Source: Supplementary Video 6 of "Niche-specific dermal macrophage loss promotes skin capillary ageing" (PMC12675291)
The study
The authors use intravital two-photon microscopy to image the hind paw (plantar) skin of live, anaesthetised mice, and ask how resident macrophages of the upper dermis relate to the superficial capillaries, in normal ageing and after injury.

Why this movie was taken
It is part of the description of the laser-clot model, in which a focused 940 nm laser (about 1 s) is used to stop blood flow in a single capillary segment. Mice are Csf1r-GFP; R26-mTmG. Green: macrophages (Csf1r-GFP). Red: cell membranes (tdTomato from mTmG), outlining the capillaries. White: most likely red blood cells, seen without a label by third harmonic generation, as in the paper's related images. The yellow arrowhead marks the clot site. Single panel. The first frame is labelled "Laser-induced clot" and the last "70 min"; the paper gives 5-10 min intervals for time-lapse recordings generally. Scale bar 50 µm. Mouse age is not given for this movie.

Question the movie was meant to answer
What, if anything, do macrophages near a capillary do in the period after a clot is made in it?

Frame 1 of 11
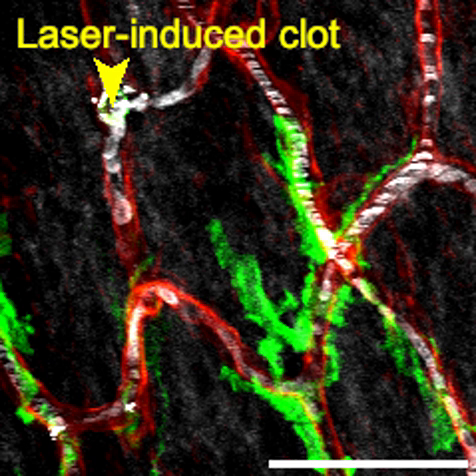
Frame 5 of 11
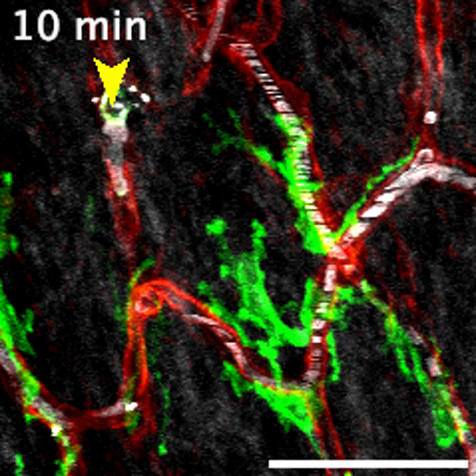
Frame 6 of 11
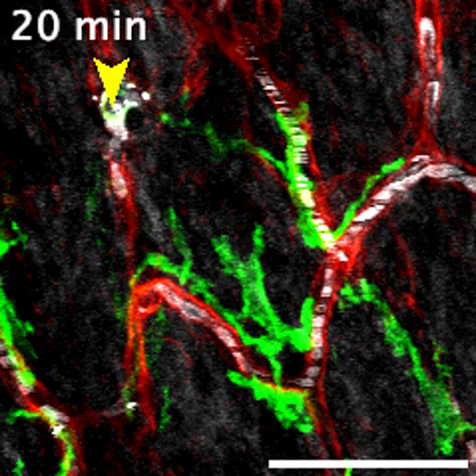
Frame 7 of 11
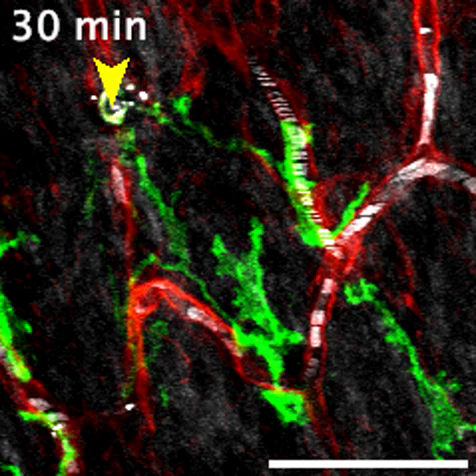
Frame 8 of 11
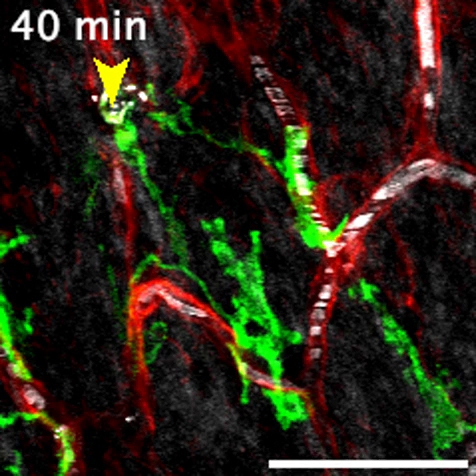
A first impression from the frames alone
The responding macrophage gives up coverage of its own healthy capillary, mainly from one end. Seen: as this cell extends toward the clot, its body shortens along the perfused vessel from roughly 39 to 21 µm, mostly at the end away from the junction, and its spur along the junction limb withdraws. Red-cell stripes in the uncovered stretch remain visible, which argues against simple loss of focus. The shortening continues at 50-60 min, after the process has apparently lost its link to the clot, so it is not just material being paid out into a growing process. Inference: damage may redistribute macrophage cover between vessels, leaving an unhurt neighbour less attended.

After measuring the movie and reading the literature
Macrophage uncovers healthy capillary while reaching a clot
In one movie, after a tiny clot was made in a skin capillary, one macrophage on a healthy neighbouring capillary reached toward the clot and, within 70 minutes, withdrew from about half of the vessel length it had covered; whether the clot caused the withdrawal is untested.

No sham exposure, pre-clot baseline or z-stack exists for this field, and no second clot movie was supplied, so the cause of what follows cannot be tested here.

What is seen: one macrophage on a flowing capillary beside a laser clot sends a process toward it within 10 min, then withdraws along its own vessel. On registered frames its labelled length falls from 38.8 to 20.6 µm by 70 min, matching the reader's 39 to 21. Shortening starts between 20 and 30 min and continues after the process has visibly broken at 50 min. The upper edge retreats 12.7 µm and the lower 5.6 µm; a 31.5 µm spur on the adjoining limb also vanishes, so 'mainly from one end' fits the body, not the whole cell.

Focus matters but does not explain it. Red and white dip at 20-40 min and another limb leaves the projection; white never fully recovers. But red does by 70 min, when cover is lowest, green stays bright, and red-cell stripes show in the bared stretch. Of four macrophage sites tracked, two lost cover with their limb visible, one kept it, and one is unreadable.

Without a clot, 9 of 10 macrophages in two movies changed area by 17% or less, but one lost 22% by about 75 min and 42% by 130 min. The named cell lost 46% of its limb area in 70 min, which is faster, but withdrawal can clearly occur unprovoked.

The likeliest account (about 60%) is polarisation: a leading process forms and the other arms retract toward its base, as described for microglia at a cortical laser lesion. What remains new is small: here the retracting arms lay on an intact capillary. That the neighbour is left less attended is not supported. Red-cell stripes persist, and the paper's own image of this field on Day 2 shows a thinner green band again along about 30 µm of the limb, by eye.

The paper shows the event (Extended Data Fig. 5e is this field) but, in the text and figures I opened, plots only extension into the damaged niche. Another clot, in ED Fig. 6b, hints at the same in one cell by eye, while cells on the damaged vessel keep cover. Extended Data Figs 7-9 and Fig. 5, which also use clots, were not opened. The legends disagree on the reporter; with Cre labelling, unlabelled macrophages could still cover the stretch. The decisive test is donor-vessel cover against distance from the clot, with sham exposures, in full stacks through Day 2.

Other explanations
1) Spontaneous remodelling, about 20%. For: 1 of 10 no-clot cells lost a limb process and 42% of area by 130 min. Against: slower there; 9 of 10 changed by 17% or less. 2) Depth or projection change as main cause, about 10%. For: red and white dip at 20-40 min, the lower-right limb drops out, white does not fully recover; projections are 4-8 µm. Against: monotonic retreat while red recovers, steady brightness, stripes visible in the bared stretch. 3) Non-specific response to laser or imaging, about 10%. For: no sham; projected area about halves. Against: directed process, left-lower cell unchanged, no dimming. 4) Mass paid out into the process: not sufficient alone, since loss continues after the visible link breaks, though a thin link may be undetected.

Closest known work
Nearest: PMC13476746 (opened, passages): microglia migrating to a cortical laser lesion 'form a leading process while simultaneously retracting the other processes'. Same behaviour; what is left as new is only that, in one skin macrophage, the retracting arms lay on an intact flowing capillary and the loss is measured. PMC8421455 (opened, passages): capillary-associated microglia send processes to a laser injury and some 'hop off' capillaries in daily or weekly imaging; no injury-linked loss of cover in the passages read. PMC12675291 (source, passages and figures) and preprint PMC10473701 (passages): recruitment to clots; donor-vessel loss not measured in what I read. PMC8980042 (not opened, abstract only): astrocytes extend to cover vacated vessel. Uderhardt 2019 Cell (cloaking): not found in open PMC, not read; it could show the same.

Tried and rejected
Bleaching (mean green steady); drift (about 3 px or less); duplicate frames (dropped); whole-field loss of green (19.8k to 18.9k px from 0 to 70 min, though 22.1k at 10 min); lower-right cell as stable control (its limb leaves the projection); transfer of mass into the process (cannot be closed in a projection); a flow change in the bared stretch (white follows the focus dip).

